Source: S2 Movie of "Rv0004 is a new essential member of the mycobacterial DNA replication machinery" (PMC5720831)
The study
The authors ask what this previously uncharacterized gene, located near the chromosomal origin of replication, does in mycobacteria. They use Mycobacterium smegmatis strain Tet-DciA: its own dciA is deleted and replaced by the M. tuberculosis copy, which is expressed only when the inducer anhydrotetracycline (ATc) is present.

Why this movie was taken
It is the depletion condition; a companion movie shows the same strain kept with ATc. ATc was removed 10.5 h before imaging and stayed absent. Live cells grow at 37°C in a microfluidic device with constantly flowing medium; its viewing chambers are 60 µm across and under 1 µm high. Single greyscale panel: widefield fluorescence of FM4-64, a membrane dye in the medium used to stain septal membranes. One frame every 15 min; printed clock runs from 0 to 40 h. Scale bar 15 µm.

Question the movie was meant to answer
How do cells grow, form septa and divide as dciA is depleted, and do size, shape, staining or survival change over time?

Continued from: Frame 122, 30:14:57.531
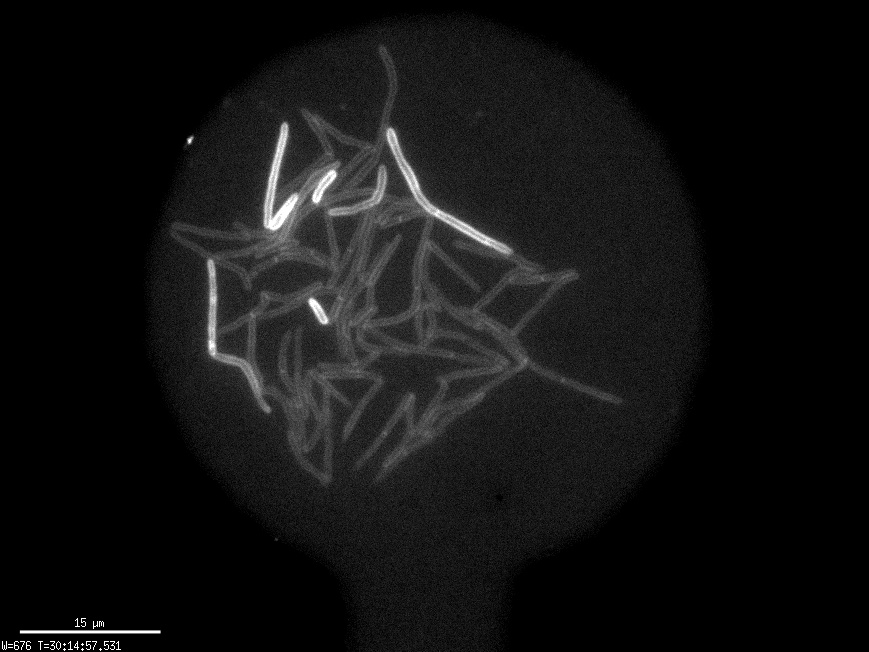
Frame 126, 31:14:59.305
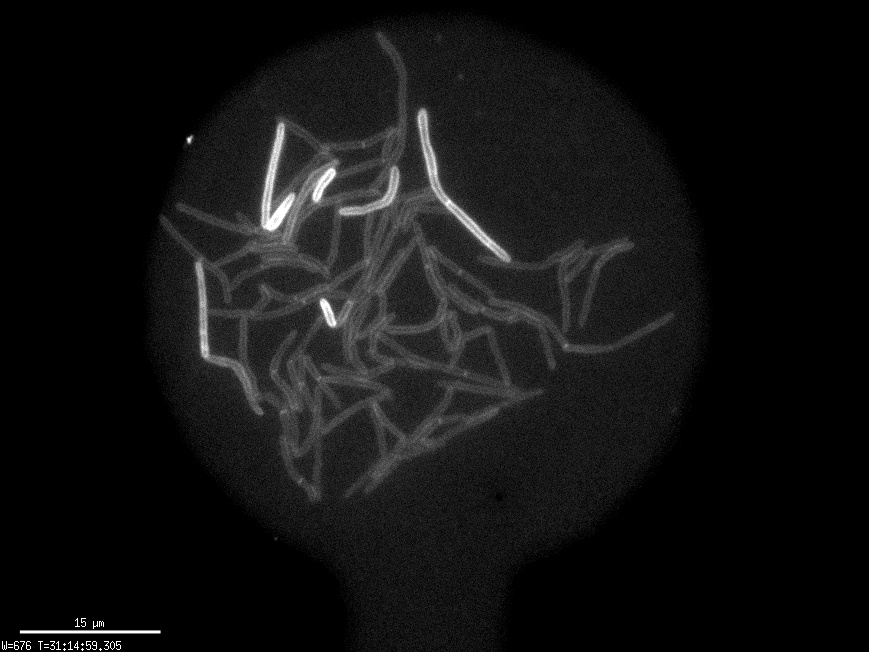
No cell fails abruptly in this hour, but slow barrier loss continues in a minority while the living majority keeps growing, almost 42 h after inducer removal. The bent 9 µm cell goes on taking up FM4-64 without lengthening. A roughly 10 µm rod beside the upper bright pair now stains visibly above the dim cells, probably an early, partial failure. The 19 µm failed chain swings outward with its length and bend almost unchanged, so its walls still hold shape and transmit force from growing neighbours.

Growth and weakening junctions probably open the network together. By clock 30:45, the right-hand corner parts: an outlying rod and its neighbours separate from the lower bundle, and a nearby loop opens. By 31:00, that loop's living rods splay outward, apparently still linked to the failed chain's tip. Flow could help spread them.

The outlying rod lengthens from about 11 to 12 µm and keeps an FM4-64 spot about 4–5 µm from its junction, where it begins to curve by 31:00; this is probably a maturing septum. Bands mark several other dim rods, including one in the upper group, by 31:15. Elongation and septation therefore persist but remain uneven. That fits replication stress without proving it, because chromosomes are unseen and residual DciA is unmeasured.

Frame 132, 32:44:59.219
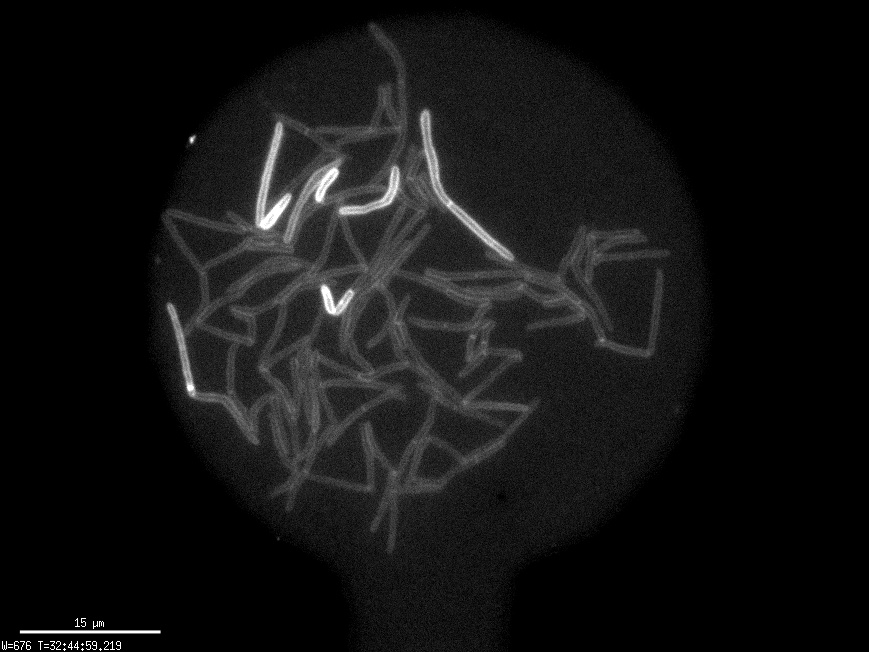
Barrier failure probably spreads to the neighbour of the dead 3 µm cell, about 43 h after inducer removal. The other arm of this V, also roughly 3 µm long, takes up FM4-64 gradually from clock 31:30 and stands out clearly by 32:00. If the two are sisters, they may have inherited a shared chromosome or envelope defect, but their ancestry is unresolved. The 10 µm rod beside the bright upper pair stays moderately stained, with little further rise, so its failure is only partial.

The living majority still divides. The 12 µm outlying rod bends sharply between 31:45 and 32:00 at the site of its FM4-64 spot, first visible at 30:00, and by 32:45 its arms measure about 5 and 9 µm. This is off-centre V-snapping about 2 h after the septum became visible. It shows that unusually long cells can still divide, which argues against a uniform division block.

In the dead 10 µm outlying cell, FM4-64 concentrates at the hinged end from 32:00, probably as membrane collapses there, while its wall keeps the rod shape.

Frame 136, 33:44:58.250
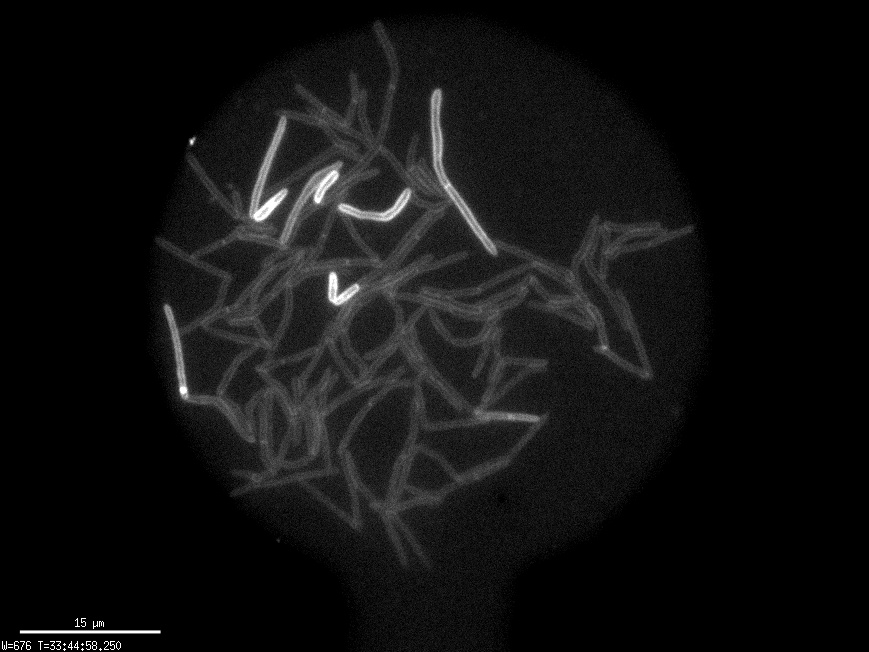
Membrane-barrier failure probably spreads to a living-network cell in the lower right about 44 h after inducer removal, far from most earlier failures. This roughly 7 µm rod takes up more FM4-64 from about clock 33:00 and stands out by 33:30, without lengthening. Scattered failures fit damage arising cell by cell as DciA dilutes, though dye or imaging stress remains possible. The 10 µm rod beside the upper pair stains no more than before, so its partial leak appears stable for now.

Growth and weakening links keep opening the network. A left-edge hinge parts by 33:00, and one freed rod swings outward; upper rods also separate by 33:15. The daughters of the 12 µm cell stay hinged but fold from about 80° to 40°, lengthening only slightly. The dead, bent 9 µm cell opens its bend between 33:30 and 33:45 at constant length, so its wall probably remains flexible, unless the bend is an unresolved junction.

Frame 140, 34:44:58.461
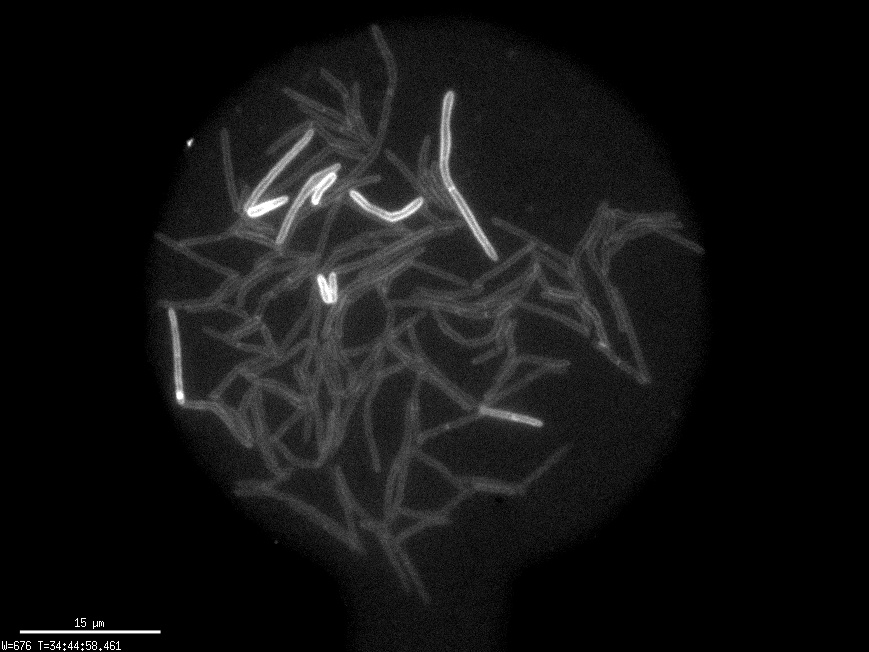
No new cell clearly loses its membrane barrier over this hour, about 45 h after inducer removal, although the partly stained 10 µm rod beside the upper pair begins to take up more FM4-64 at clock 34:45. Several failed cells come loose from their living neighbours. In the upper group, the longer rod of the first failed pair frees its outer tip by 34:00. The 7 µm failed rod at lower right parts from its chain by 34:15, and a living rod about 6–7 µm long swings outward from the break. The dead 19 µm chain also separates from the living chain at its lower tip. Growing rods probably strain these old junctions, while dead partners cannot lengthen to relieve the load; flow or gradual wall cleavage could contribute.

The two dead 3 µm cells stay hinged and fold almost shut between 34:30 and 34:45. Since neither grows, shifting neighbours or released tension probably moved them.

Most cells still exclude dye, and FM4-64 spots on a few dim rods suggest septa, though no new division can be assigned confidently within the moving network.

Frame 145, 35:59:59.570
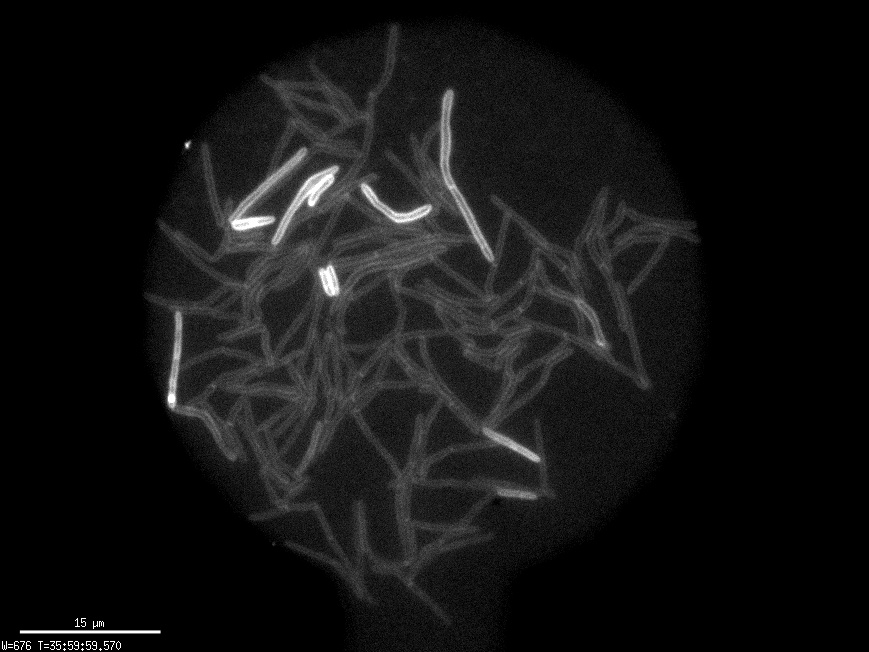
Membrane-barrier failure probably advances in three cells, about 46 h after inducer removal. The 10 µm rod beside the upper pair, only partly stained for hours, takes up much more FM4-64 by clock 35:15 and joins the bright group at unchanged length, so a slow leak can worsen in a second step. The other two lie on the right side of the network. One is a bent rod, roughly 6 µm long, that already carried an FM4-64 spot near one tip. Dye becomes visible along its length by about 35:15–35:30, so local membrane disruption may again precede wider dye entry. The other, a rod about 4 µm long at the lower right, brightens gradually from 35:15. Visible filamentation is therefore not required before failure. Chromosome damage, envelope stress or dye toxicity could each contribute.

Most cells still exclude dye, and their network keeps loosening. At the far right, a living rod about 7 µm long swings through a wide arc around its junction between 35:00 and 36:00, while the upper group splays open. The dead 3 µm pair reopens slightly, then lies parallel by 35:45, so its hinge flexes passively.

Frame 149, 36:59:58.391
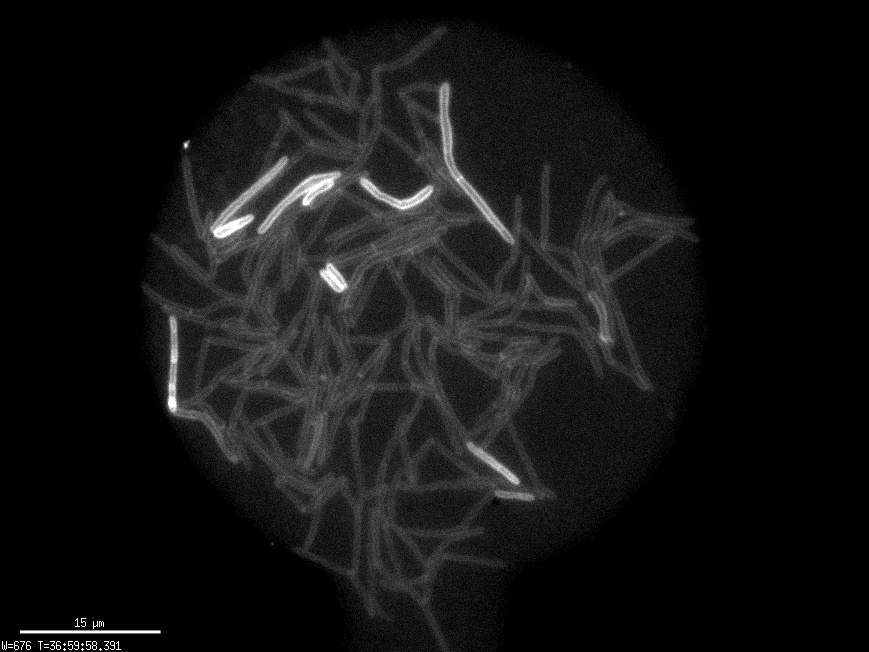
The living majority continues to grow and build septa about 47.5 h after inducer removal, while visible barrier failure pauses. No new cell takes up FM4-64 strongly. The two latest failures stay near 6 and 4 µm, supporting growth arrest, while a roughly 5 µm rod in the lower central bundle stains slightly more than its neighbours and may be an early failure, although overlap could add signal.

FM4-64 spots persist from about clock 36:30 on dim rods in the central bundles, probably at septa, but no new division can be assigned confidently.

The network keeps spreading by growth and loosening links. An upper living chain swings outward, an 8 µm rod on the right turns upright by 36:45, and the leading rod in the outlet advances about 3 µm, helped perhaps by flow. The first failed pair folds from about 40° to 20° without lengthening, so dead cells still move passively. Survival therefore remains mixed rather than collapsing uniformly.

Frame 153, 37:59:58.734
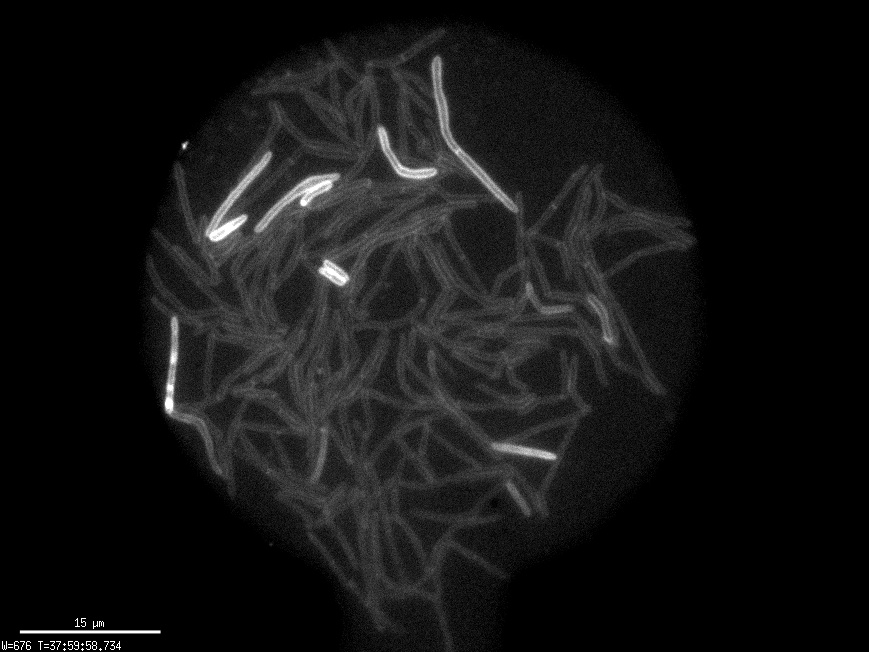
Membrane-barrier failure probably spreads to two more cells about 48.5 h after inducer removal. A bent, roughly 6 µm cell in the right-hand network, already faintly brighter at clock 37:00, takes up more FM4-64 and stands out along both arms by 37:45. The roughly 5 µm rod in the lower central bundle now stands out too, supporting the earlier suspicion. Neither lengthens visibly, and their ordinary size again shows that failure is not limited to very long cells.

The living majority still excludes dye. Near the right edge, the roughly 8–9 µm rod tilts and carries a central FM4-64 spot by 37:45, probably a septum, so division machinery still assembles.

Nearby living rods spread outward, probably reorienting the dead 7 and 4 µm cells. The bent 9 µm cell loses contact at one tip between 37:30 and 37:45 and swings about 30° with its bend unchanged, so its wall holds shape after release. In the outlying dead cell, dense spots separate more clearly, consistent with continuing membrane collapse inside an intact wall.

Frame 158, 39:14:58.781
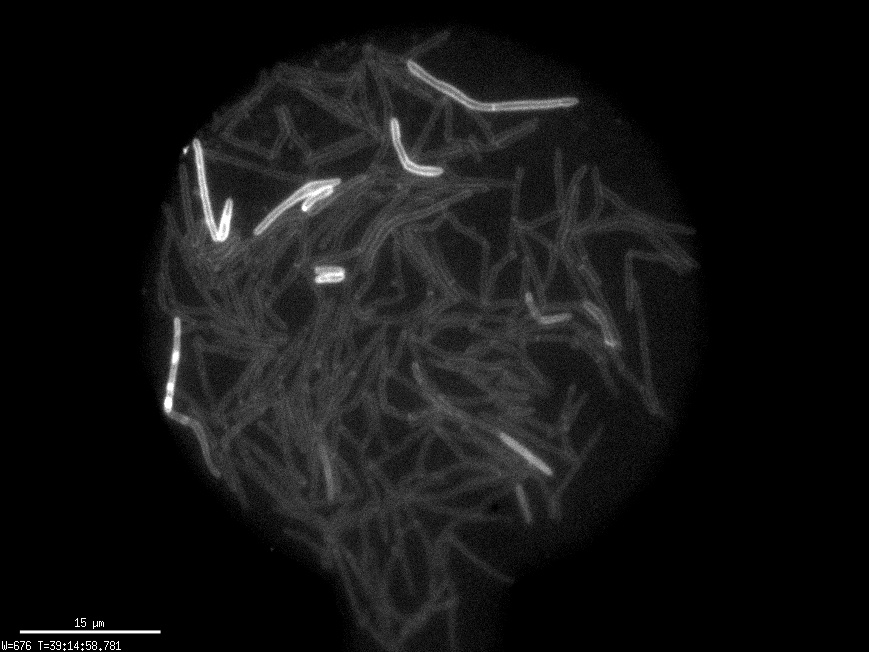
No further cell clearly loses its membrane barrier, nearly 50 h after inducer removal, and the main change is mechanical: dead cells turn as whole units while the living network spreads around them. The dead 19 µm chain leaves the living chain touching its lower tip, so contact there had persisted or been remade. It rotates about 45°, fastest between clock 38:30 and 38:45, with its bend preserved. The first failed pair holds nearly still until 39:00, then turns about 50° by 39:15 with its narrow V almost unchanged, as neighbouring living rods rearrange. That suddenness suggests a strained link gave way rather than growth alone, though flow could add force. Walls therefore stay stiff hours after barrier failure, and the hinge holds through this fast turn, although it has folded under slower loads.

The dead 7 µm and 3 µm cells also rotate without lengthening. One rod above the 7 µm cell stains slightly more, perhaps an early failure, though overlap could explain it. Most cells still exclude dye, so DciA depletion has produced scattered death here, not uniform collapse.

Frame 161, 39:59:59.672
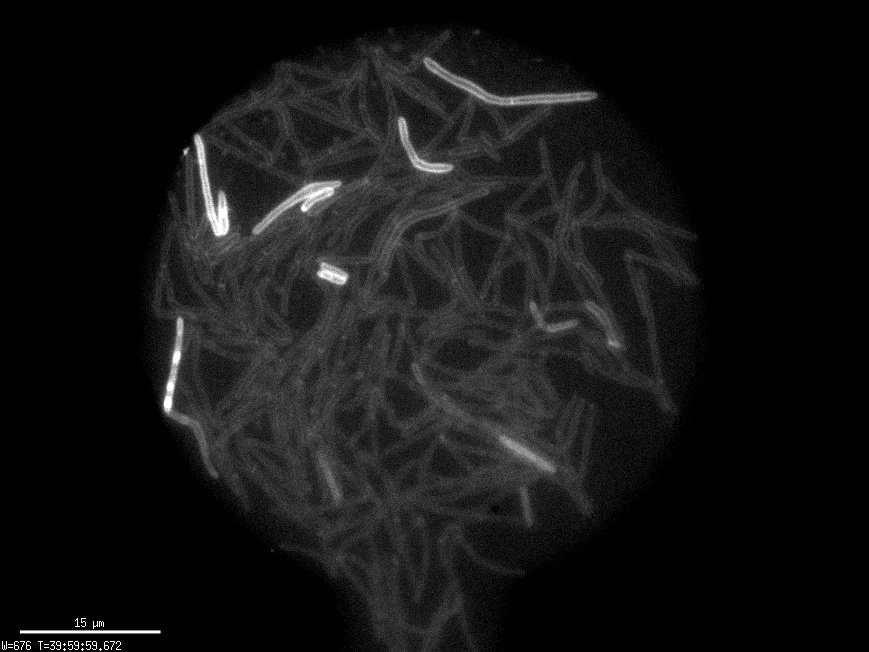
The living majority still crowds the chamber about 50.5 h after inducer removal, and no new cell clearly loses its membrane barrier. The suspected rod above the dead 7 µm cell stays only faintly brighter, so its failure remains unproven. Division cannot be scored confidently, because overlapping rods blur the lower bundles.

Living rods keep shifting, most visibly at the lower right and in the upper network, and carry dead cells passively. The 19 µm chain moves about 2 µm outward, mainly between clock 39:30 and 39:45, with its bend intact. The two 3 µm cells turn gradually by about 20°. The first failed pair folds further, so its hinge still flexes long after both cells failed.

Two founders have therefore produced probably well over 100 cells, with roughly 16 failures of varied length. Residual DciA, carried-over chromosomes or escape from repression could sustain survivors. Slowed, uneven growth and scattered death fit replication stress, but only the ATc companion and DNA measurements can separate this from dye or imaging stress.

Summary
M. smegmatis grows by adding envelope at its poles, builds a septum, then snaps daughters into hinged V shapes. Without ATc, existing DciA should dilute as cells grow. FM4-64 shows membranes and septa, but neither DciA nor DNA.

Two founders, about 4 µm long, divided by clock 3:30. Their descendants numbered seven or eight by 10:00, 13–15 by 15:00, about 25 by 20:00 and perhaps 35–40 by 24:45. Doubling therefore took roughly 5 h or more after the first division. Hinged sisters formed an angular network that growth and breaking links later opened.

From 16:15, scattered cells took up far more FM4-64 and stopped growing, probably because their membrane barrier failed, some abruptly and some over hours. More failures followed from 22:30 to 37:45, in cells about 3 to 11 µm long and one 19 µm chain of joined cells. About 16 had failed by 40:00. Their outlines mostly persisted, while well over 100 dim cells probably remained, packed into the chamber.

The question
The movie answers this partly. Growth, septation and V-snapping continue through much of depletion: 6:00–8:45, 13:15–14:15 and 30:00–32:00 show septa followed by snapping. Lengths become uneven, with some rods at 9–14 µm before dividing, though hidden junctions may exaggerate this. One septum took about 4.5 h to separate (22:45–27:15).

Staining and apparent survival change most: 16:15, 26:00–26:30 and 27:45–28:15 show strong dye uptake with growth arrest, while 40:00 shows that most cells still exclude dye.

The companion movie, with ATc, helps. Its covered area doubles about every 5.5 h between 5 and 20 h, against roughly 7 h here, so a pace slower than 3 h is not by itself a sign of depletion; overlap limits both figures. Its rods are mostly shorter, and only two clearly bright cells appear by 29 h among well over 100. More failures and longer rods therefore go with DciA depletion, although one chamber of each cannot exclude chance or the longer dye exposure here. Impaired replication still needs DNA labelling and DciA measurements.

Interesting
1. Barrier failure can coincide with daughter separation. The first bright pair snapped and one sister jumped in staining within the same 15 min (16:00–16:15); the outlying sisters failed within 30 min of snapping at 27:15. M. smegmatis separation is a fast mechanical fracture (PMC4999543), so a weak septum might tear; shared chromosome damage is the alternative. I am confident of the timing in these two cases, but many other snaps were harmless. Faster imaging with a DNA-damage reporter would test it.

2. Short cells, about 3–4 µm long, fail alongside long ones. Off-centre division might leave them with missing or cut chromosomes, but they could also simply be newborn, and a cell about 4 µm long also fails with ATc. Their failure is fairly secure; this cause is speculative. Imaging a nucleoid label, origin marker and viability dye together would distinguish these.

3. In the outlying 10 µm cell, dense FM4-64 spots precede fuller labelling and later separate, while the rod outline survives over 12 h. Membrane may collapse inside an intact wall. The pattern is clear in one cell, but its mechanism is uncertain. Separate wall and membrane labels, plus electron microscopy, would test it; varying dye and light would check for toxicity.

